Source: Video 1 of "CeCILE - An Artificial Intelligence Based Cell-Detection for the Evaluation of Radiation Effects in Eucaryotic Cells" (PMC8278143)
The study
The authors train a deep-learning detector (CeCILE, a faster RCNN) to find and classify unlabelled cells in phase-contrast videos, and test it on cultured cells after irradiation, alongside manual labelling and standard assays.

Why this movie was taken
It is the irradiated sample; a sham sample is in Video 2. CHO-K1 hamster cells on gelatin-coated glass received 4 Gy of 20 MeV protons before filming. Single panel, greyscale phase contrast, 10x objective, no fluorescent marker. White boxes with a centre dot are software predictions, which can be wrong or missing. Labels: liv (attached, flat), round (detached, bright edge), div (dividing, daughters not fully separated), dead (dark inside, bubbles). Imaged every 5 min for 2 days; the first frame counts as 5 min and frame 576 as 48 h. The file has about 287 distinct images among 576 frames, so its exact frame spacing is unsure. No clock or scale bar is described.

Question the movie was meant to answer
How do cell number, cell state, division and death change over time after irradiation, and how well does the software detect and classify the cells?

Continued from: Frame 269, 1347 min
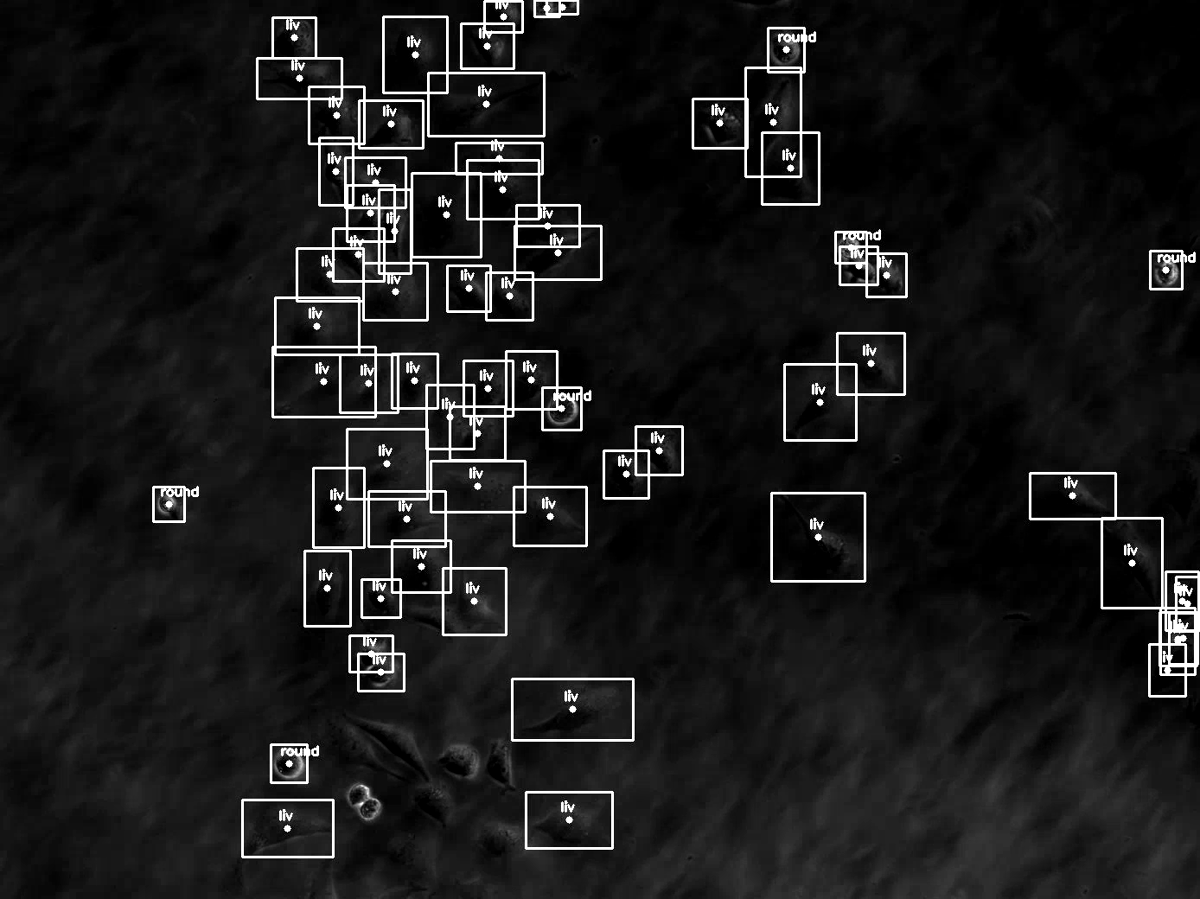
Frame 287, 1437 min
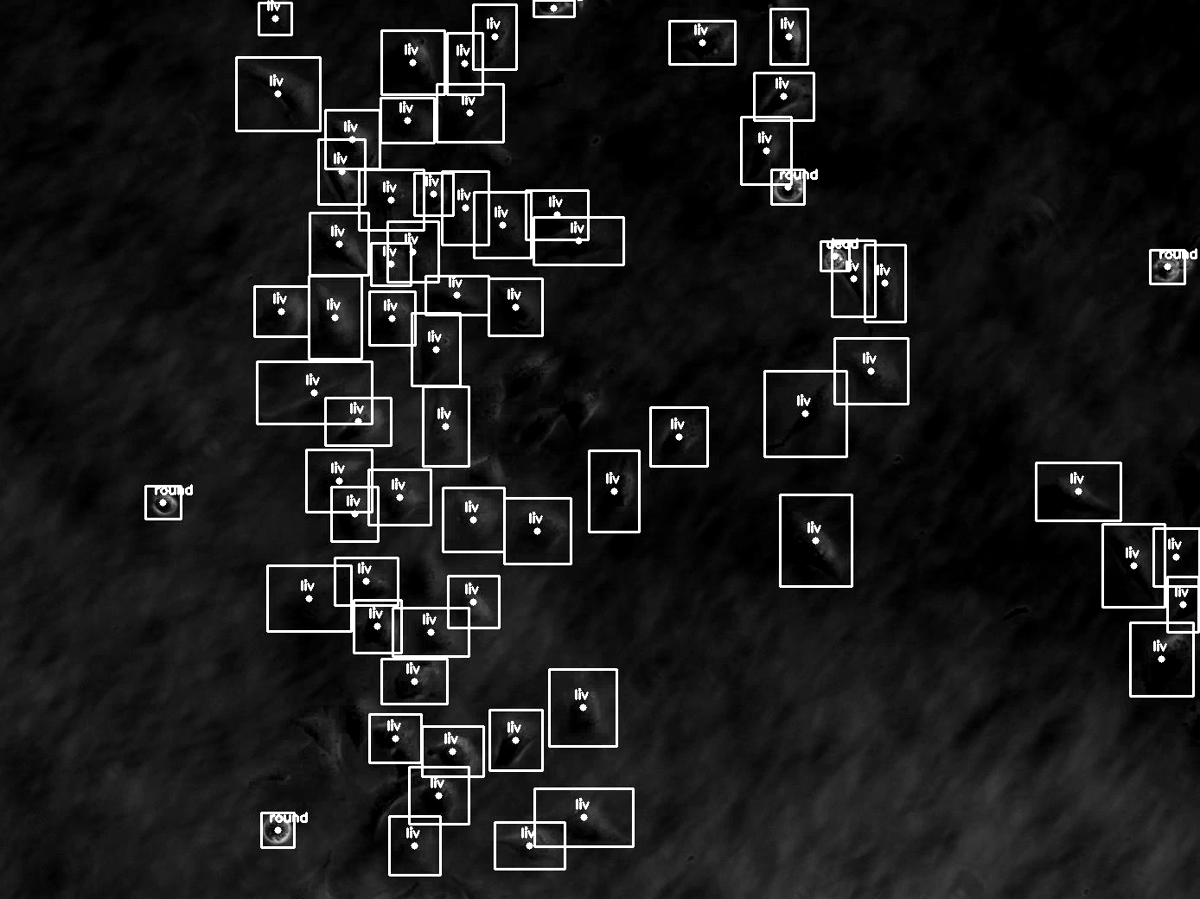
Mitosis continues at a high rate, with about four likely divisions in 90 minutes; release from G2 and ordinary growth remain equally good readings, since the sham's boxes rise in parallel. In the right-hand column, an elongated cell rounds by 1362 min, is two touching round bodies by 1377 and two attached cells by 1407, so its spindle and cleavage furrow worked without obvious stalling. The cell rounded at the cluster's right edge becomes two by 1392. A bottom-group cell rounds at 1377 and looks double by 1407, and an upper-central one gives an apparent pair by 1437.

The other cell I expected to divide, in the bottom group, turns rough and flattens from 1392 min. Cortical blebbing during mitotic exit could explain that, but I see no secure pair. Two more cells have newly rounded.

In the right-hand trio, a compact bright body repeatedly gains and loses the dead label, a possible death, while its neighbours spread. About 68 boxes against 44 at the start suggest slow net growth, although missed cells around the central and bottom groups exaggerate the shortfall.

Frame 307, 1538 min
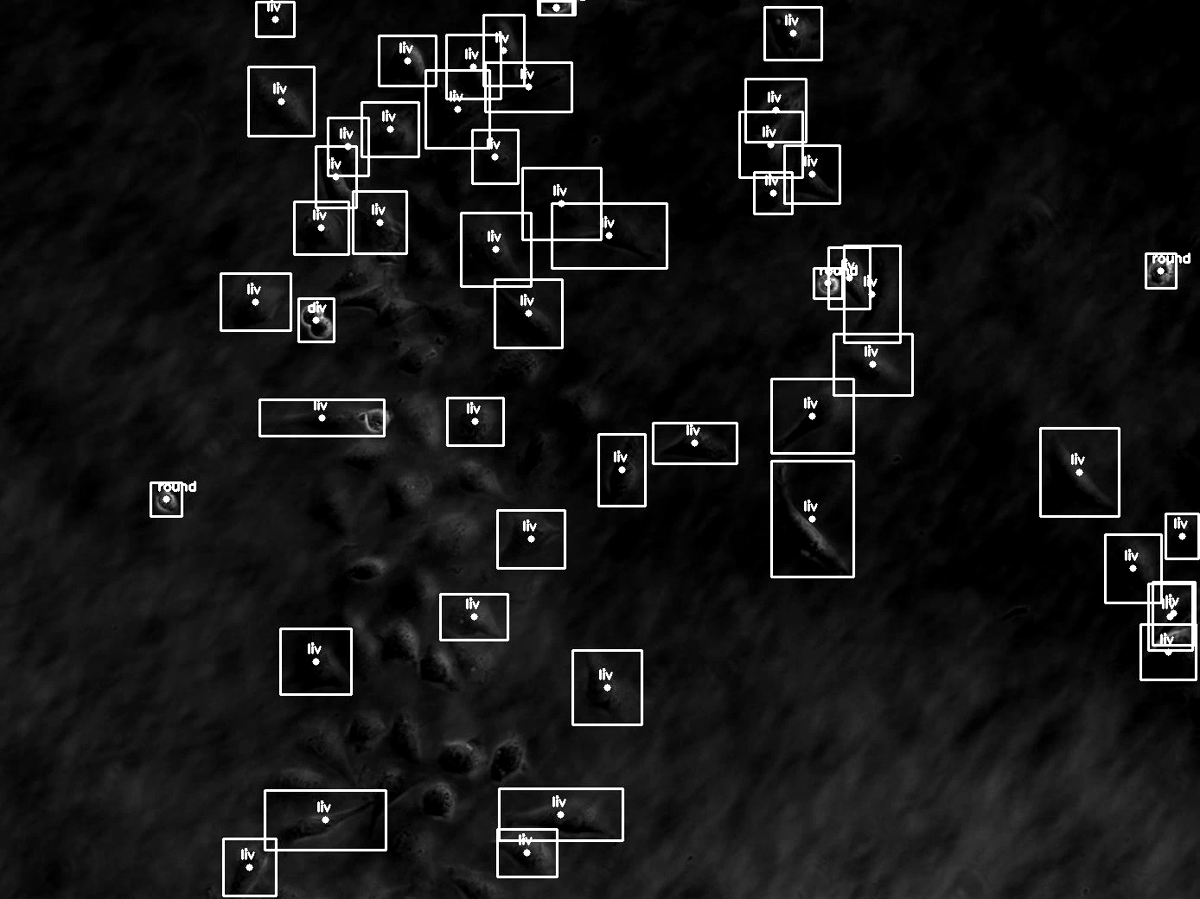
Mitosis continues, perhaps below its earlier peak, and both cells newly rounded at 1437 min have divided. The one at the lower-left margin has a div label at 1453 and two touching daughters at 1473, which then flatten and move apart; the one in the upper right column leaves two attached cells over a similar time. In the central cluster, a cell still attached at 1503 is round by 1523 and two-lobed at 1538, correctly called div. That pace suggests its spindle satisfied the checkpoint and its actomyosin ring constricted without obvious delay.

Just below it, another cell is attached at 1473 min, round at 1478 and bubbly by 1483, then shrinks to a small irregular body that has not separated by 1538. Blebbing about five minutes after rounding leaves little time for a spindle to form, so this looks more like contraction and blebbing, perhaps early death, than slow mitosis. The lower cell in the right-hand column stretches into a long spindle.

Boxes fall from about 68 to 46, but many central and bottom-group cells remain visibly attached without boxes, so this is lost detection, not mass death. The trio's compact body still alternates between dead and round, leaving its fate unproven.

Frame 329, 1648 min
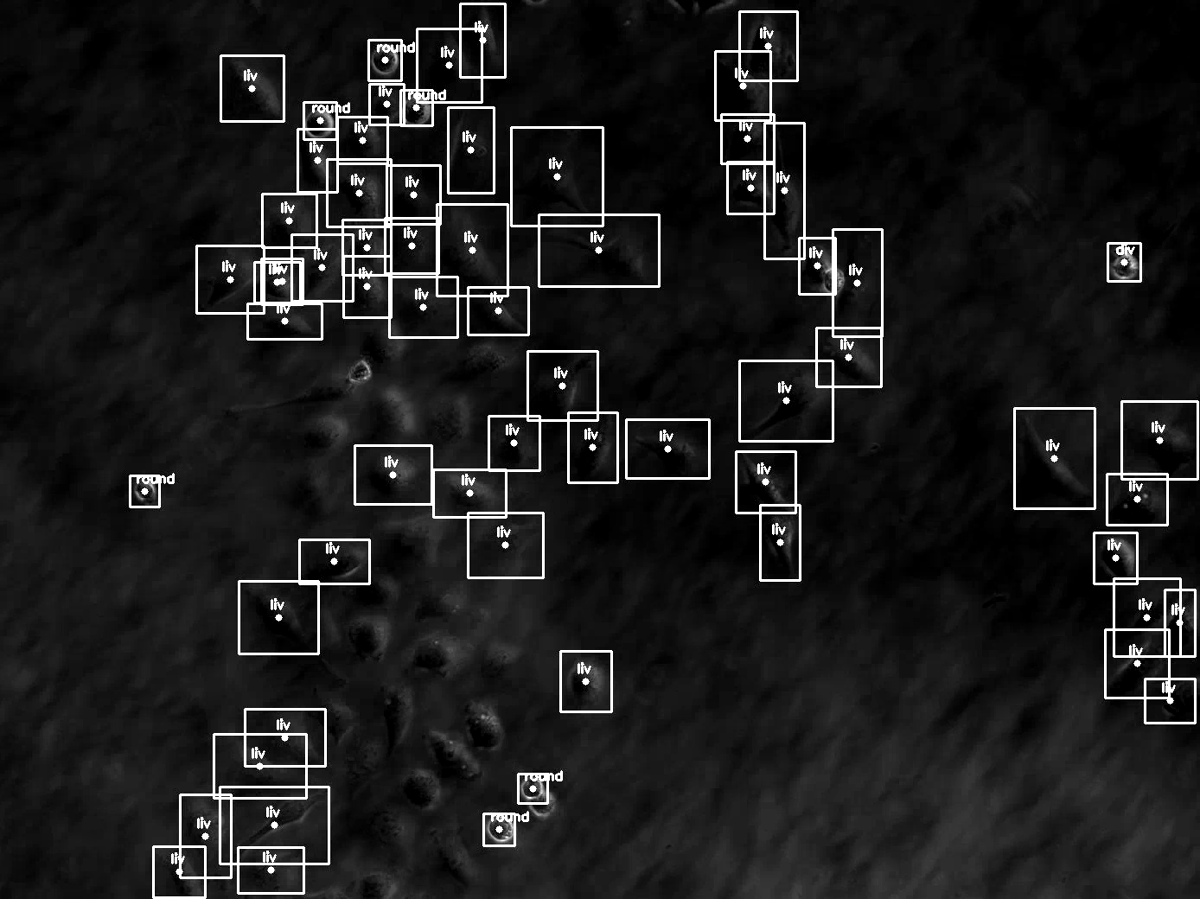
Mitosis continues, and the irregular bright body below the central cluster now looks more like a dying cell than a slow division. More than two hours after it retracted, it has not separated; it has shrunk, turned angular and briefly carried a dead label. It blebbed within about five minutes of rounding, so a long spindle-checkpoint arrest did not precede this. DNA damage may still have triggered it, but nothing here shows the cause or that it entered mitosis.

Other cells divide promptly. The dividing cell just above it leaves two attached daughters by 1558 min. The long spindle in the right-hand column rounds by 1558, looks double by 1573 and is two spreading cells by 1593, so elongation did not stop its spindle or cleavage furrow from working. An elongated bottom-group cell rounds by 1613 and has two touching bodies by 1648, beside another newly rounded cell.

Three upper-central cells are round, one for about 90 minutes, perhaps delayed at the spindle checkpoint. The isolated upper-right cell's new div label is doubtful after long rounding. Boxes rise to about 65, mostly through recovered detection.

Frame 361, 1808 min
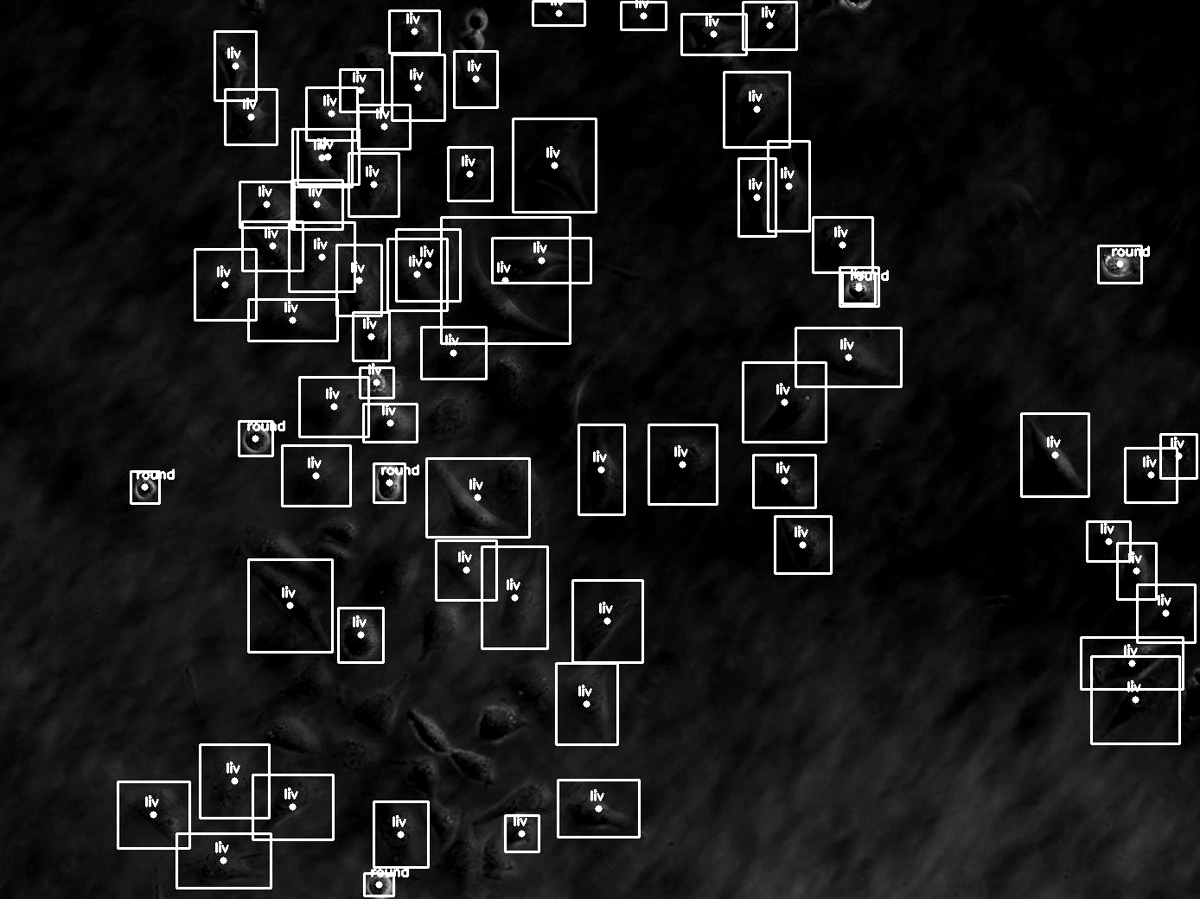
Most cells entering mitosis still finish it, so any lasting damage does not stop their spindle or furrow from working; I count at least seven likely divisions in 160 minutes. Right of the bottom group, a cell flat at 1628 min and round by 1648 is two touching bodies at 1668, and the newly rounded cell below it splits over the same time. The isolated cell beside the upper left group is attached at 1703 min, round at 1728 and two attached cells by 1753. In the central cluster's left side, a cell rounds by 1753, is probably two touching bodies by 1783 and flattens into a pair by 1808. Two bright unboxed bottom-group cells at 1728 also divide by 1753 and 1768. Just above the irregular body, a cell round at 1768 is two touching cells by 1793. The three rounded upper-central cells all respread, at least one apparently as a pair, so prolonged rounding was not permanent arrest.

A minority look stuck. The irregular body below the cluster remains small and unsplit five hours after retracting; its single dead label and current liv label settle nothing, though slow death seems likely. The isolated upper-right cell never separates, so its earlier div label was probably wrong. A compact right-column cell stays bright, perhaps arrested or detaching. Two central cells have newly rounded.

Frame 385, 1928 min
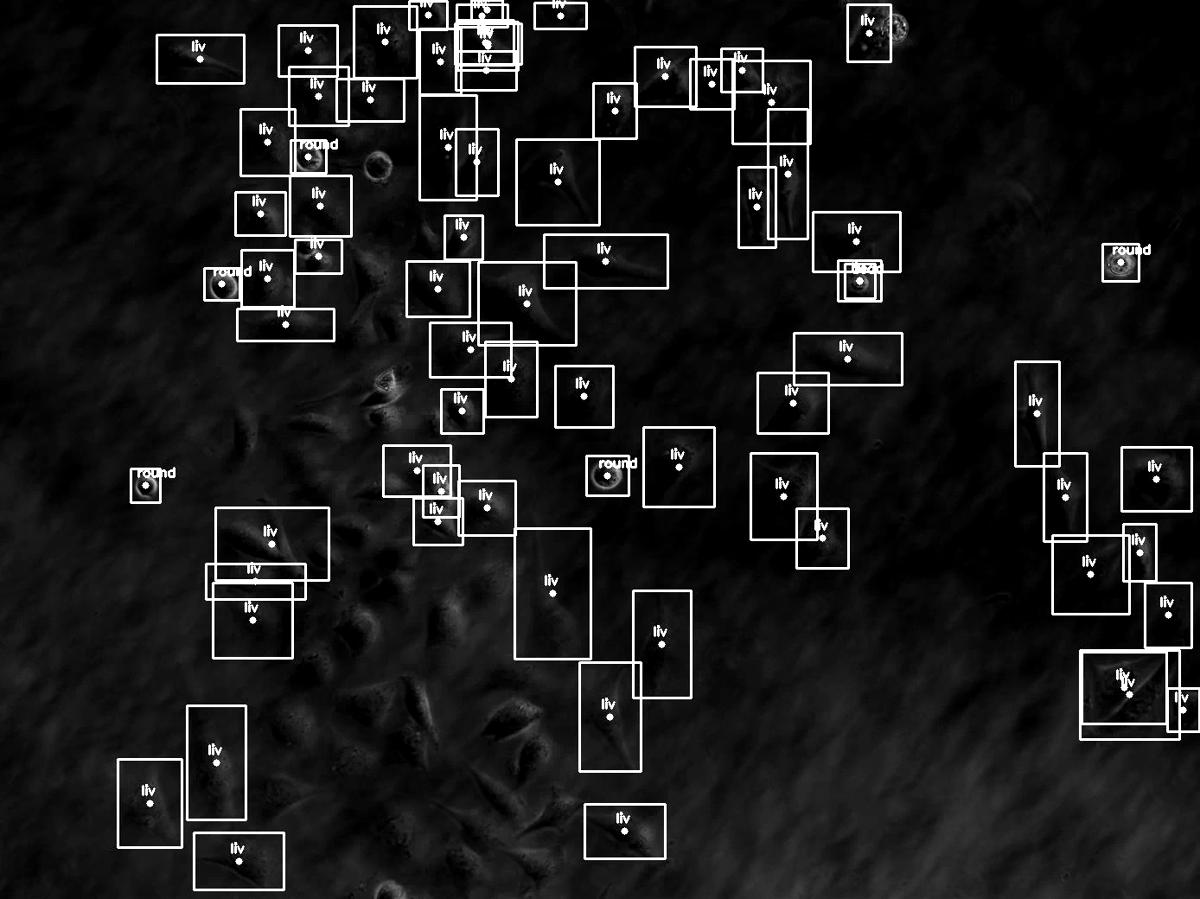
Mitosis keeps up its pace, with at least eight likely divisions in two hours. The population is larger, and some early dividers may be reaching a second mitosis, but I have not traced lineages.

Timing is mostly brisk. In the far-right group, a long spindle rounds by 1828 min and is two cells by 1848. Of the two rounded central cells, the left one becomes a pair by 1848; the other's outcome is unclear. Lower down, two neighbouring cells, both round at 1828, split by 1848, and an attached neighbour rounds at 1848 and is two cells by 1868. Higher in the cluster, another is round at 1868 and two by 1908. An unboxed bottom-group cell, round at 1903, is cleaving at 1908 with a small third lobe between its two daughters; by 1913 only two bodies show and by 1918 they flatten. The lobe was probably a cortical bleb, since no third daughter follows. Checkpoint and cleavage furrow evidently still work here, whatever damage the chromosomes carry. Four more cells have newly rounded.

A bubbly body at the upper-right margin, called div and then dead, never clearly splits; blebbing death is plausible. The irregular central body remains unsplit seven hours after retracting, consistent with slow death. Missing boxes still hide many attached cells.

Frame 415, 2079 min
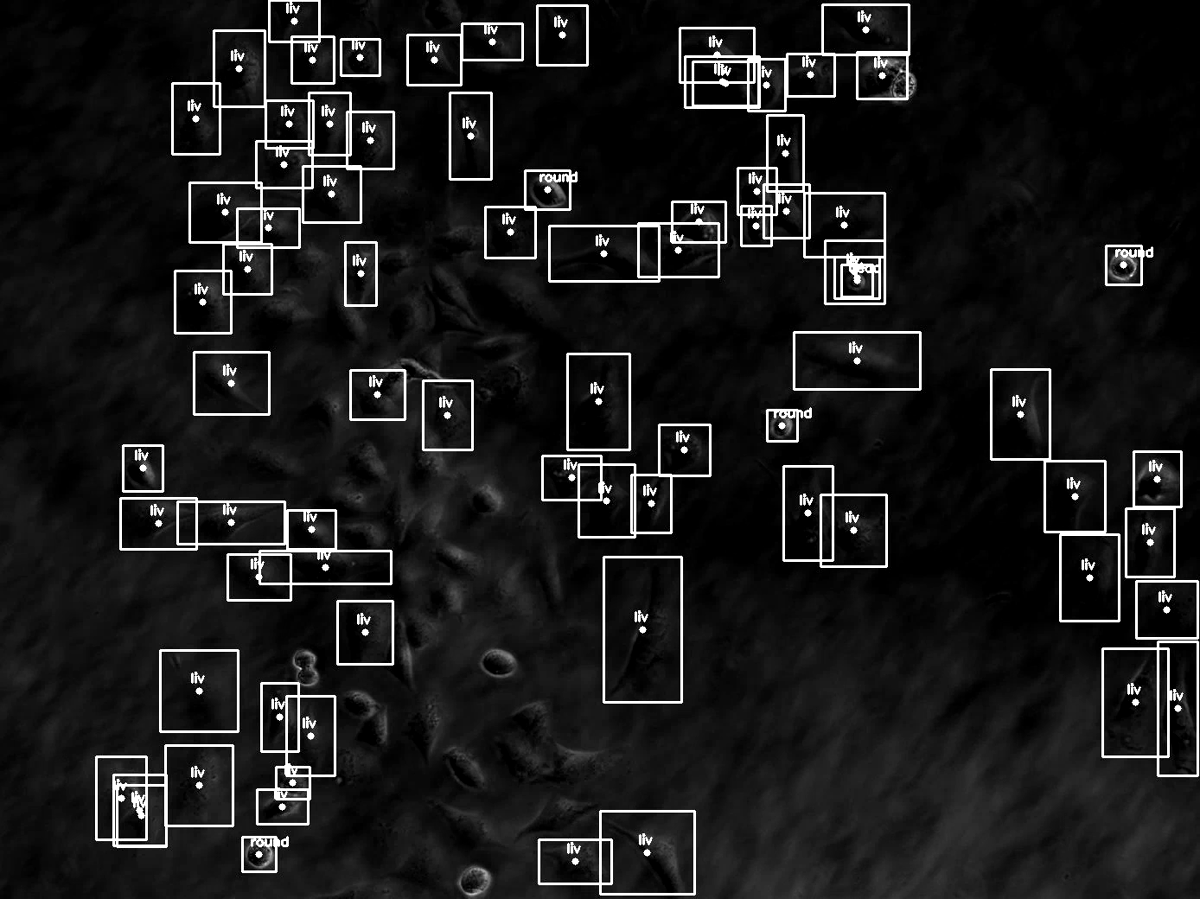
Mitosis keeps up its recent pace: I count at least ten likely divisions in 150 minutes, so many irradiated cells still build a working spindle and cleavage furrow. The round cell right of the central cluster is two attached cells by 1953 min. Its neighbour rounds at 1978 and appears as two cells by 2003. An upper-right column cell takes a similar course between 2003 and 2029. A central cell is two-lobed by 2044 and a spreading pair by 2054. In the bottom group, four cells that are round between 1978 and 2003 become touching daughters by 2019, and more pairs appear there by 2069.

A small isolated cell at the left margin, round since the first frame, tapers and begins to spread from about 2029 min. After more than 33 hours rounded, weak attachment explains it better than mitotic arrest or death.

The irregular central body lies against a darker neighbour, and a bright ring is still visible over that cell at 2054 min. The broad process that appears from 2003 could belong to either cell, so respreading is not shown; the neighbour may be covering or engulfing a dead cell.

The isolated upper-right cell remains round and unsplit. The bubbly upper-right body persists, still consistent with death. One cell left of the right-hand column has been round since 2029, possibly in mitosis.

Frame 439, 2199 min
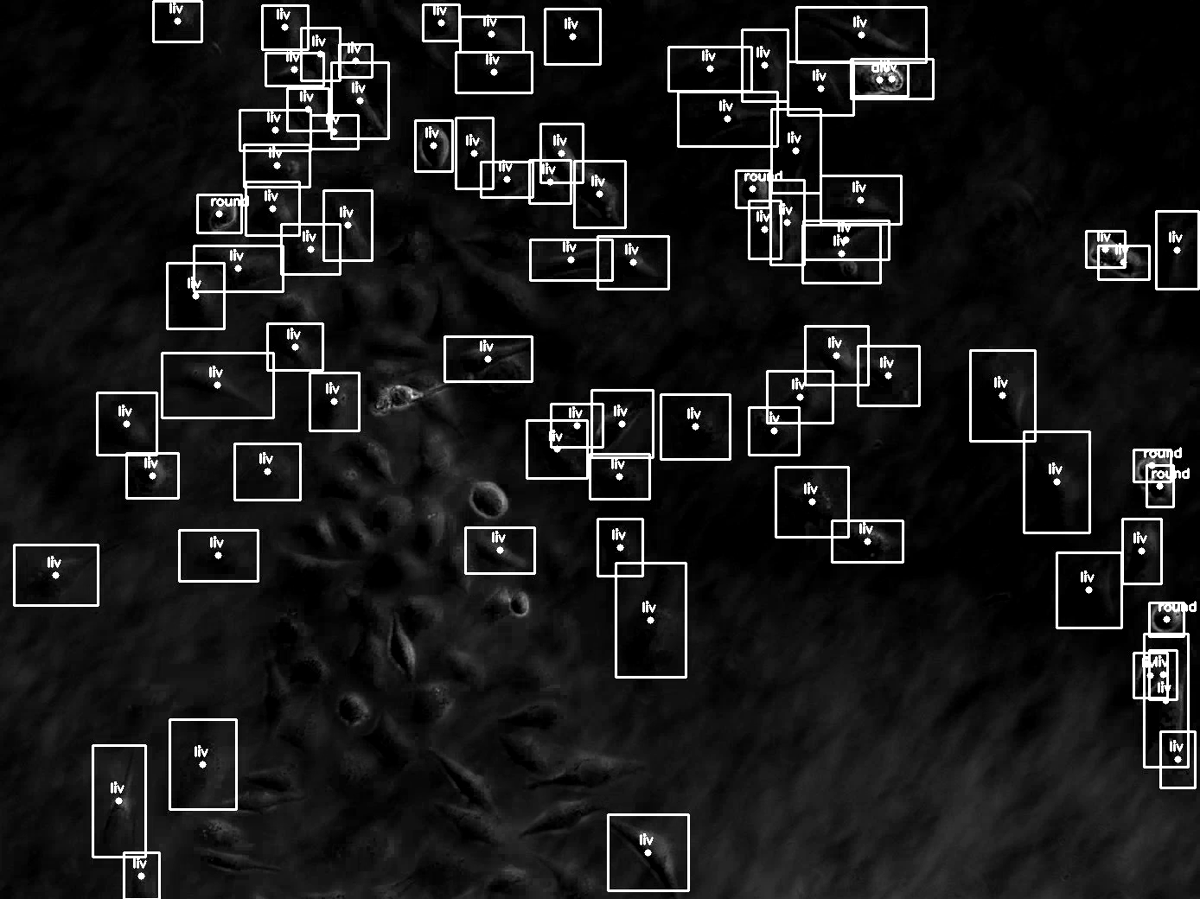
Irradiated cells keep entering and completing mitosis: I count at least seven likely divisions in two hours, though a growing population contributes more each hour. The cell left of the right-hand column that I suspected was mitotic is two attached cells by 2099 min. The rounded upper-central cell becomes a pair by 2119. On the cluster's right, one cell is flat at 2139, round at 2159 and apparently two by 2179, so its spindle checkpoint was satisfied quickly. Nearby, an elongated cell rounds by 2119 but separates only around 2179 to 2199, and a far-right one takes at least 100 minutes to look double. Misattached or damaged chromosomes could explain such delays.

The irregular central body is bright and knotted again by 2099, with a thin strand running toward a spread neighbour, and it is now larger than the small remnant seen earlier. It may therefore include a living neighbour wrapped around that remnant; a retraction fibre, a cytokinetic bridge from failed division or slow death are all possible.

The isolated upper-right cell finally looks lobed, but late division and blebbing remain indistinguishable. The bubbly body's new div label is doubtful.

